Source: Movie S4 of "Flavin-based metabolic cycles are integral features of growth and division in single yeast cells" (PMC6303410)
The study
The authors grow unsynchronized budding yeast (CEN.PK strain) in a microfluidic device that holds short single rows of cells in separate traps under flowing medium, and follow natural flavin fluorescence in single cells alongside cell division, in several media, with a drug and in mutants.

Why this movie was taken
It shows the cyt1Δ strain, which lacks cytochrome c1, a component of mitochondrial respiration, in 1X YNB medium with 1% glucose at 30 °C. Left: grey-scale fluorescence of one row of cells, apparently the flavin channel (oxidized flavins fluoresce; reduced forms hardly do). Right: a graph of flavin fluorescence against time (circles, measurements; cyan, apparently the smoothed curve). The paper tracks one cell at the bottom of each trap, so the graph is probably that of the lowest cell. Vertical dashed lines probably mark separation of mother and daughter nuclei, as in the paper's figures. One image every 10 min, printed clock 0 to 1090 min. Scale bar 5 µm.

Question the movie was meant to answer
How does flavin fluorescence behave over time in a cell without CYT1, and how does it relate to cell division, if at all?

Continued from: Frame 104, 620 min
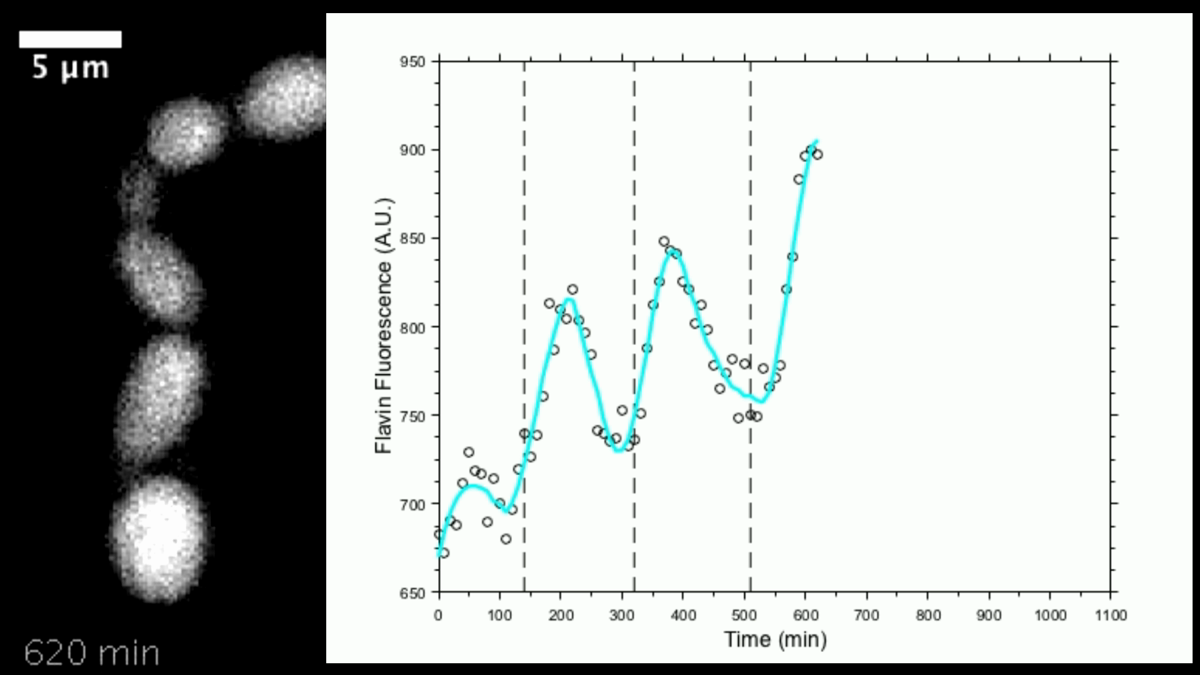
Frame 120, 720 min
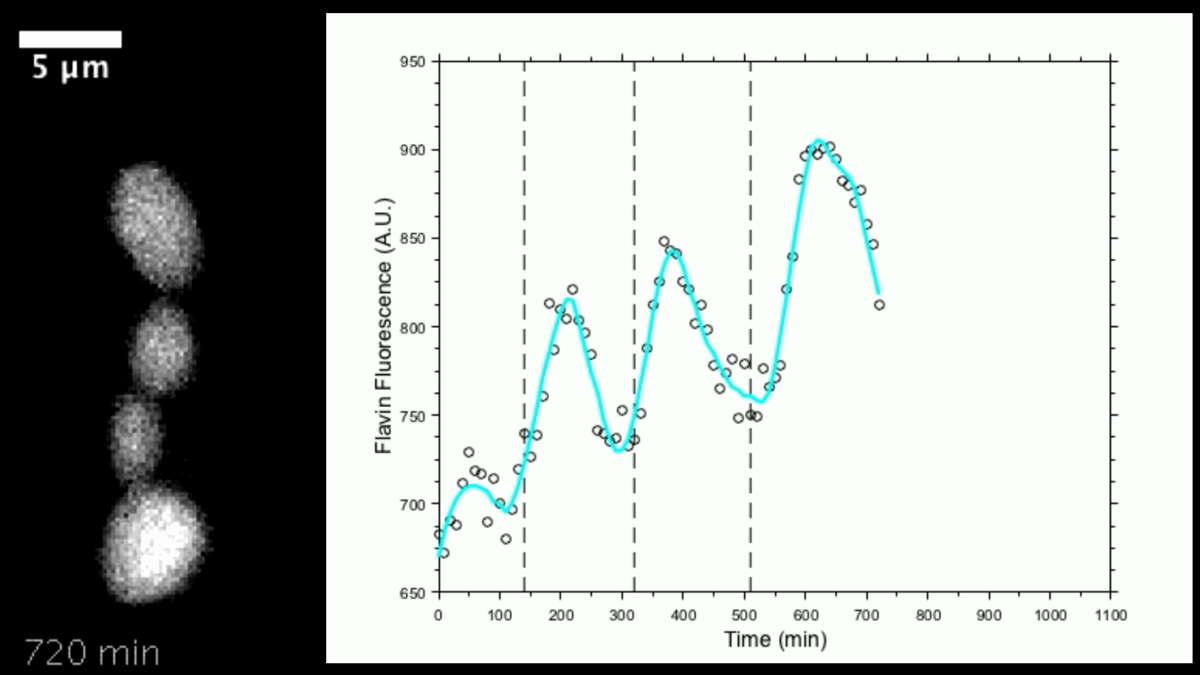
The lowest cell's flavins turn back from their third peak, completing another swing without cytochrome c1. Readings hold near 900 units to 640 min, ease to about 877 by 690 min, then fall faster to about 812 by 720 min. This peak comes roughly 240 min after the second, against 170 min before.

Budding is delayed too. By 670 min two small bodies lie between the lowest cell and its daughter: the dimmer, against the lowest cell, is probably its new bud and enlarges to 720 min; the brighter is probably the daughter's. That puts budding about 150-160 min after the last marked division, compared with 80-100 before, and no fourth division has followed by 210 min. Flavin turn and budding slip together, the decline setting in at about 650-660 min as the bud emerges, which suggests the rhythm tracks commitment to a new bud better than nuclear division. Early reduction of flavins is plausible while the bud is still tiny; dilution could steepen the fall later.

The upper descendants leave by 690 min, probably with the flow, without a matching drop.

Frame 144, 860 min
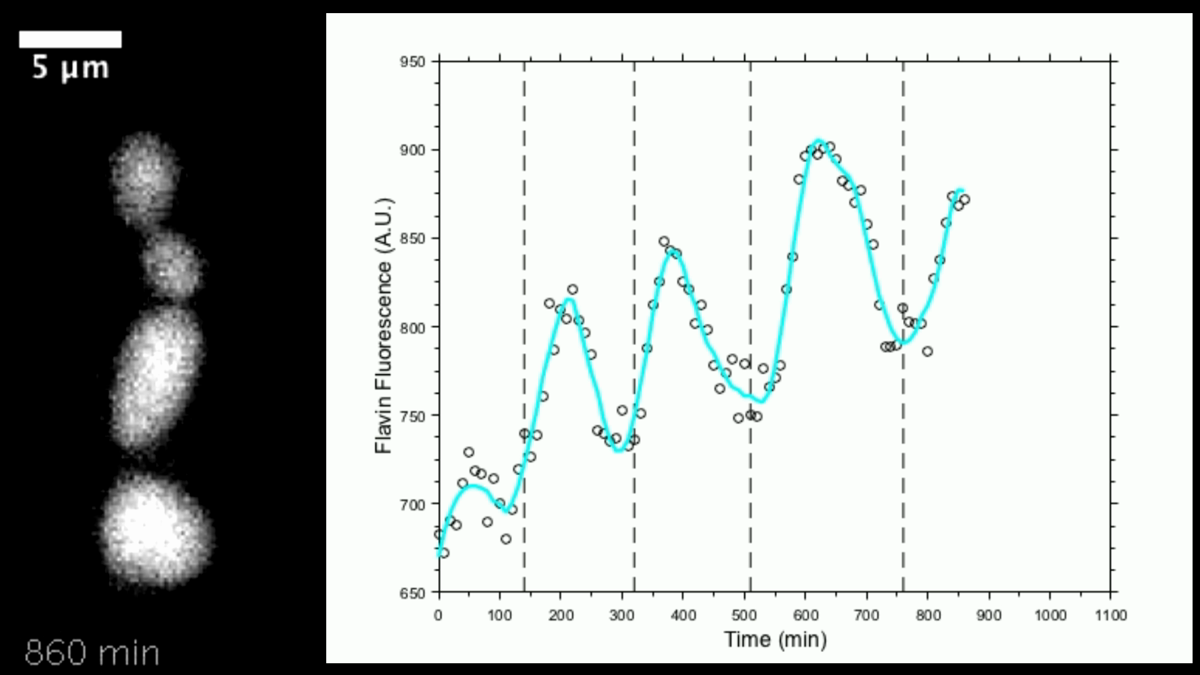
The lowest cell's flavin rhythm stretches along with its cell cycle, the best evidence yet for coupling without cytochrome c1. Readings bottom out near 789 units by 730-750 min, the fourth division is marked at 760 min, and the signal climbs from 800 min to about 870 by 840-860 min. This division comes 250 min after the third, but only about 90 min after the bud became clear, much as in earlier cycles, so the delay lay mainly before budding, probably in G1. All four smoothed troughs fall within roughly 30 min of division, so my earlier preference for budding over division as the marker was too strong. Rising troughs still suggest slow flavoprotein accumulation, with faster redox swings plausible on top.

The dim bud becomes a large, bright daughter and parts from its mother by 860 min; the reading holds, arguing against stray light. The mother turns upright during this climb, as in the third rise, but by 860 min it has swung oblique again without losing signal, so orientation alone does not set the reading.

The older daughter leaves by 800 min, and the small cell above probably grows a bud.

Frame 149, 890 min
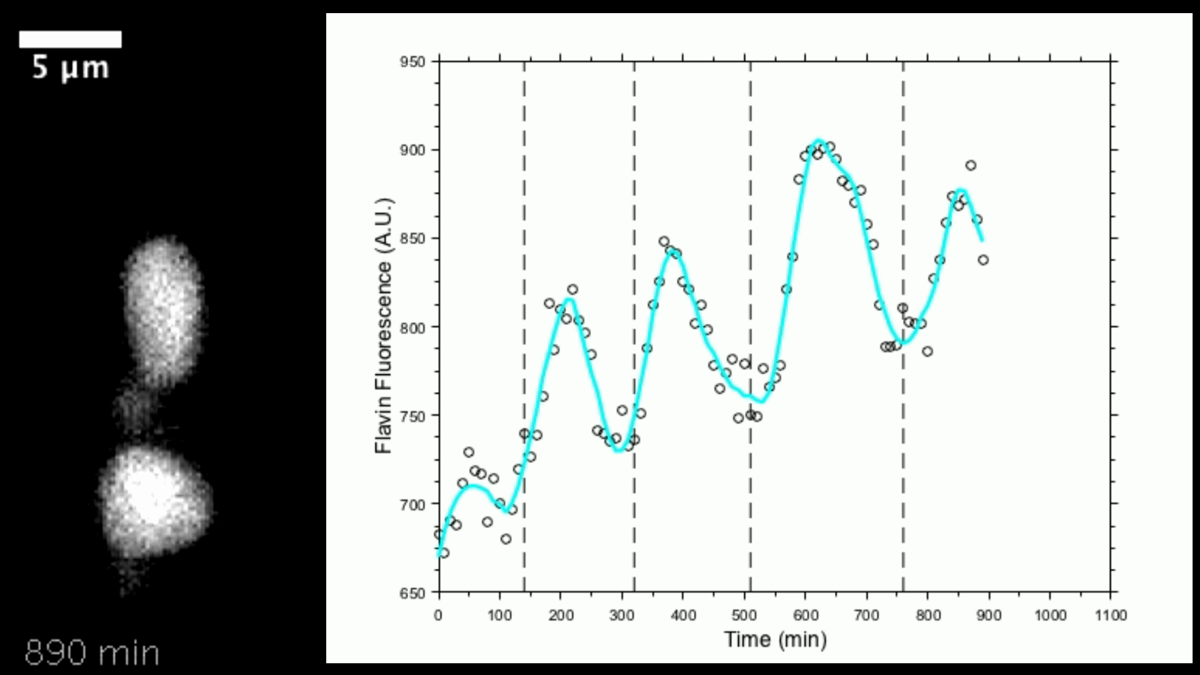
The lowest cell's flavins turn back from a fourth peak as it starts another bud, so the pairing of decline with budding holds again without cytochrome c1. Readings touch 891 units at 870 min, then fall to about 860 and 838 by 890 min, a drop larger than the usual scatter. The smoothed peak, near 855 min, comes about 95 min after the fourth marked division. It is lower than the third, so my idea of steadily rising peaks weakens, although the troughs have climbed.

A faint body emerges from the lowest cell's underside by 880 min, with no other cell there to be its parent. Budding therefore comes about 120 min after division, sooner than last time. The dim body enlarging between the two cells from 870 min is then probably the daughter's own bud. Early dilution by such a tiny bud should be slight, which favours a shift toward reduced flavins.

The two upper cells leave by 880 min, but the fall continues afterwards.

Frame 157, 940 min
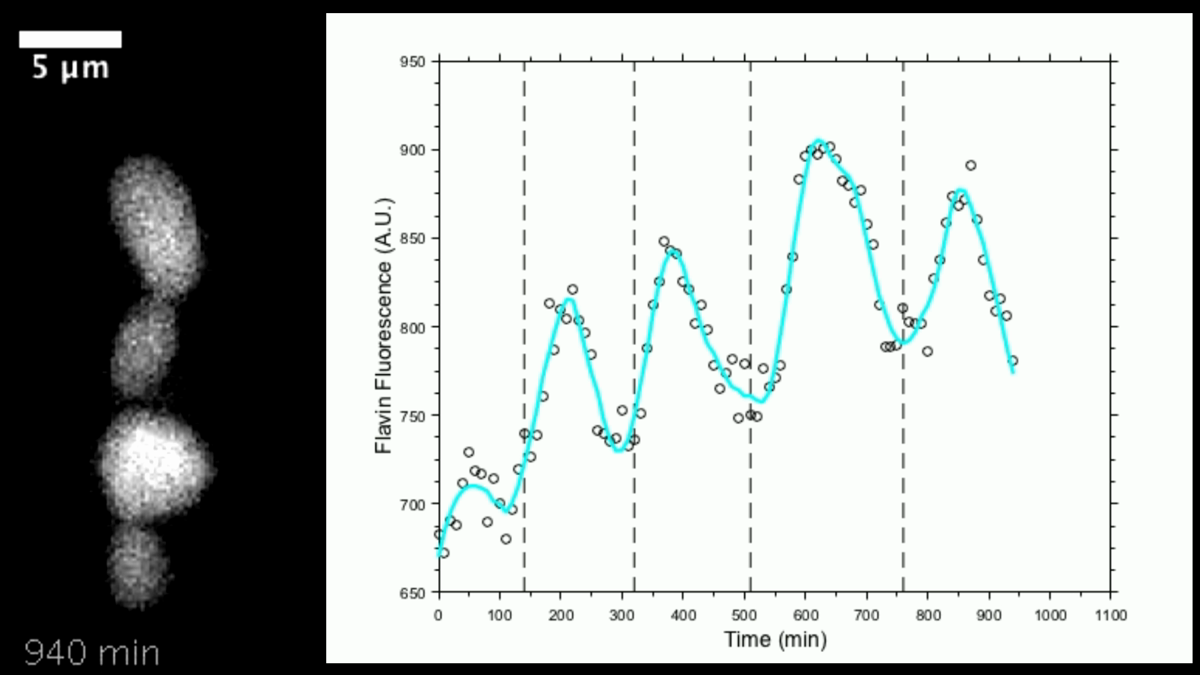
The lowest cell's flavin signal keeps falling as its new bud grows, so decline accompanies budding again without cytochrome c1. Readings drop from 838 to about 809 units by 910 min, hover there, then reach 781 at 940 min. Most of the fall from the fourth peak came while the bud was tiny, which fits flavins becoming more reduced; the bud is now large enough that flavoprotein passing into it could also contribute. The last point is slightly below the previous trough, so the idea of ever-rising troughs weakens, though one reading is within the scatter. No fifth nuclear division is marked, 180 min after the fourth.

The dim body above lengthens and swings with the daughter's lower end, supporting its identity as the daughter's bud. The daughter dims as that bud grows, hinting at the same pairing in a second cell, although its signal is not plotted. Both buds remain dimmer than their mothers.

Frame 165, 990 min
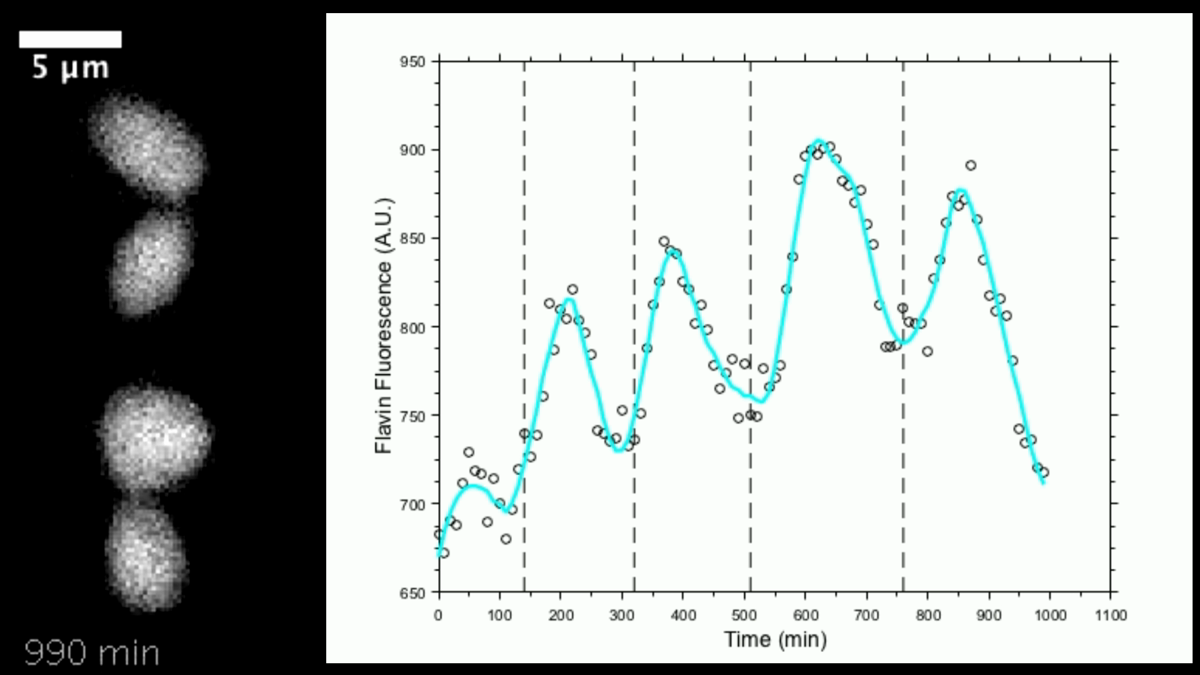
The lowest cell's flavin signal falls steeply as its bud grows, its deepest decline so far without cytochrome c1. Readings drop from 781 to 742 units by 950 min, then ease to about 717 by 990 min, below the previous three troughs. That ends my idea of a steadily rising baseline: any flavoprotein build-up has been reversed or outweighed. More reduced flavins still fit, but the bud enlarges and brightens as its mother dims, so flavoprotein passing into it probably contributes more now. The bud's greater thickness also adds brightness.

The daughter and its bud draw away together, opening a clear gap below them. Losing their stray light may add to the sharpest drop, though the slower fall continues after they are gone.

No fifth division is marked, 230 min after the fourth and about 110 min after this bud appeared. The budded phase is already longer than in the last cycle, so this delay, unlike the earlier one, lies partly after budding.

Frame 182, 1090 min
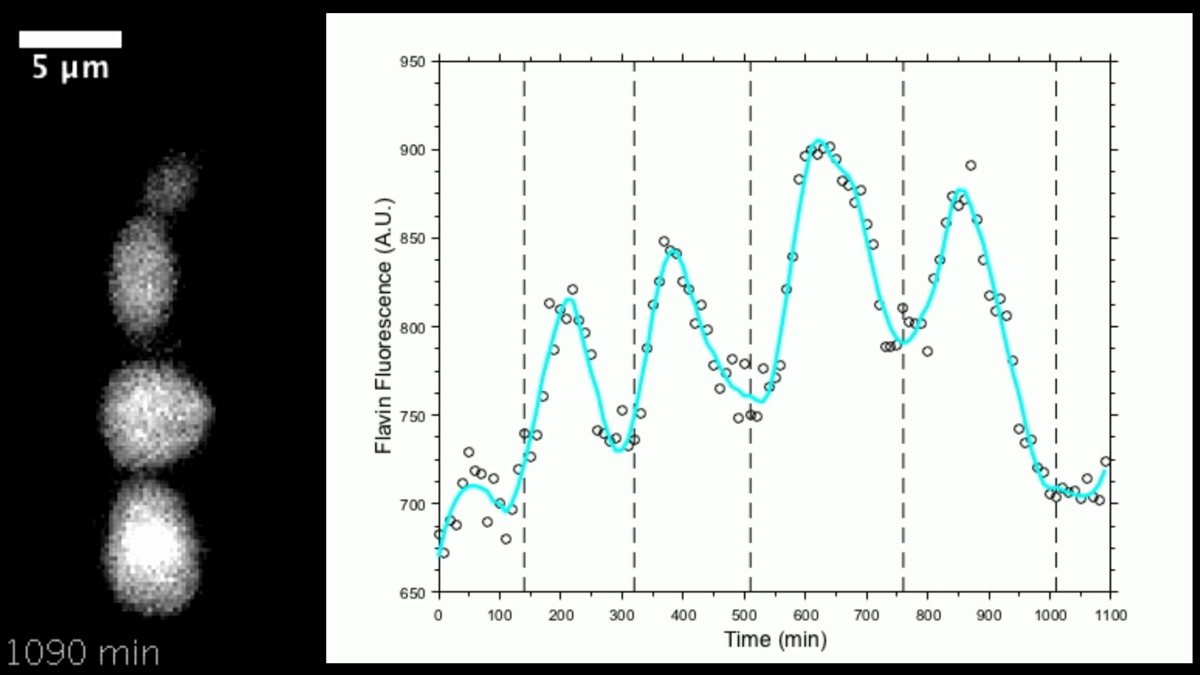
The lowest cell divides again as its flavin signal enters a long trough, so all five marked divisions now lie at or close to low flavin fluorescence without cytochrome c1. The fall ends near 705 units by 1000 min, nuclear separation is marked at 1010 min, and readings stay around 702-714 until 1080 min. The final 724 hints at recovery but is within the scatter. This cycle again lasts about 250 min, with some 130 min from budding to division. Divisions and flavin peaks slowed together, consistent with coupling independent of respiration, though one cell cannot reveal its cause.

The new daughter underneath brightens past its mother while the plotted reading stays flat. The graph therefore follows the mother, and stray light adds little. The daughter's rise could be growth, more flavoprotein or oxidation.

The older daughter leaves between 1030 and 1040 min; a dim bud stays attached to its former bud, which is therefore probably proliferating too.

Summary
Budding yeast lacking cytochrome c1 should be unable to pass electrons through complex III, so these cells presumably live by fermenting glucose. They still bud and divide throughout the movie, while the flow probably carries away descendants at the upper end. The lowest cell remains in the trap throughout as a mother, and its flavin fluorescence rises and falls in large swings after a small early hump. Smoothed peaks come near 215, 385, 620 and 855 min, and troughs near 110, 295, 525 and 760 min, with a long final trough from about 1000 to 1080 min. Divisions are marked at 140, 320, 510, 760 and 1010 min. The signal is low around each division, climbs for roughly 65-110 min afterwards, then falls while a new bud grows. The simplest reading is flavins becoming oxidized after division and reduced during budding. Flavoprotein content, dilution into the bud and cell shape could also contribute, as the signal cannot separate them. The mother also tends to stand more upright when bright, but she turned oblique near 860 min without dimming, so orientation alone cannot make the swings.

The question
The movie answers partly. It shows clearly that a cell without CYT1 still has strong flavin swings: four smoothed peaks stand about 85-150 units above the troughs before them, and the last fall is about 170 units, well beyond the scatter (frames at 260, 580, 860 and 1090 min). The swings run about one per division cycle, with all five marked divisions at or near a trough. When division intervals lengthen from 180-190 to 250 min, peak intervals lengthen from about 170 to 235-240 min, and each peak falls roughly a third to just under a half of the way from one division to the next, which supports coupling. The rhythm therefore does not need intact complex III. This agrees with other work in which lowering oxygen left single-cell NAD(P)H oscillations intact, and which attributes them to biosynthetic processes taking turns through the cell cycle (PMC9970877). One cell cannot show how general this is, which process drives the other, or whether amplitude differs from wild type.

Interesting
1. The mother's cycle slows midway. The first delay, before the fourth division, lies mainly before budding (about 150-160 min from division to bud, against 80-100 before); the next lies partly after it (about 130 min from bud to division, against about 90-100 before). Ageing, light damage or poorer growth could explain this. I am confident of the slowing, not the cause. Test: reduce exposure and compare many mutant and wild-type mothers with G1 and mitosis markers.

2. Slow drift underlies the swings. Smoothed troughs rise from about 695 to 790 units, then fall to about 705. Flavoprotein may accumulate and later decline, separately from redox changes. I am moderately sure there is drift, unsure of its meaning. Test: track a tagged flavoprotein, cell volume and NAD(P)H together.

3. The last daughter brightens past its mother, which stays in a trough after 1010 min. They may differ in metabolic phase or flavoprotein inheritance, though thickness could mislead. My confidence is low. Test: plot volume-corrected signal for many mother-daughter pairs.

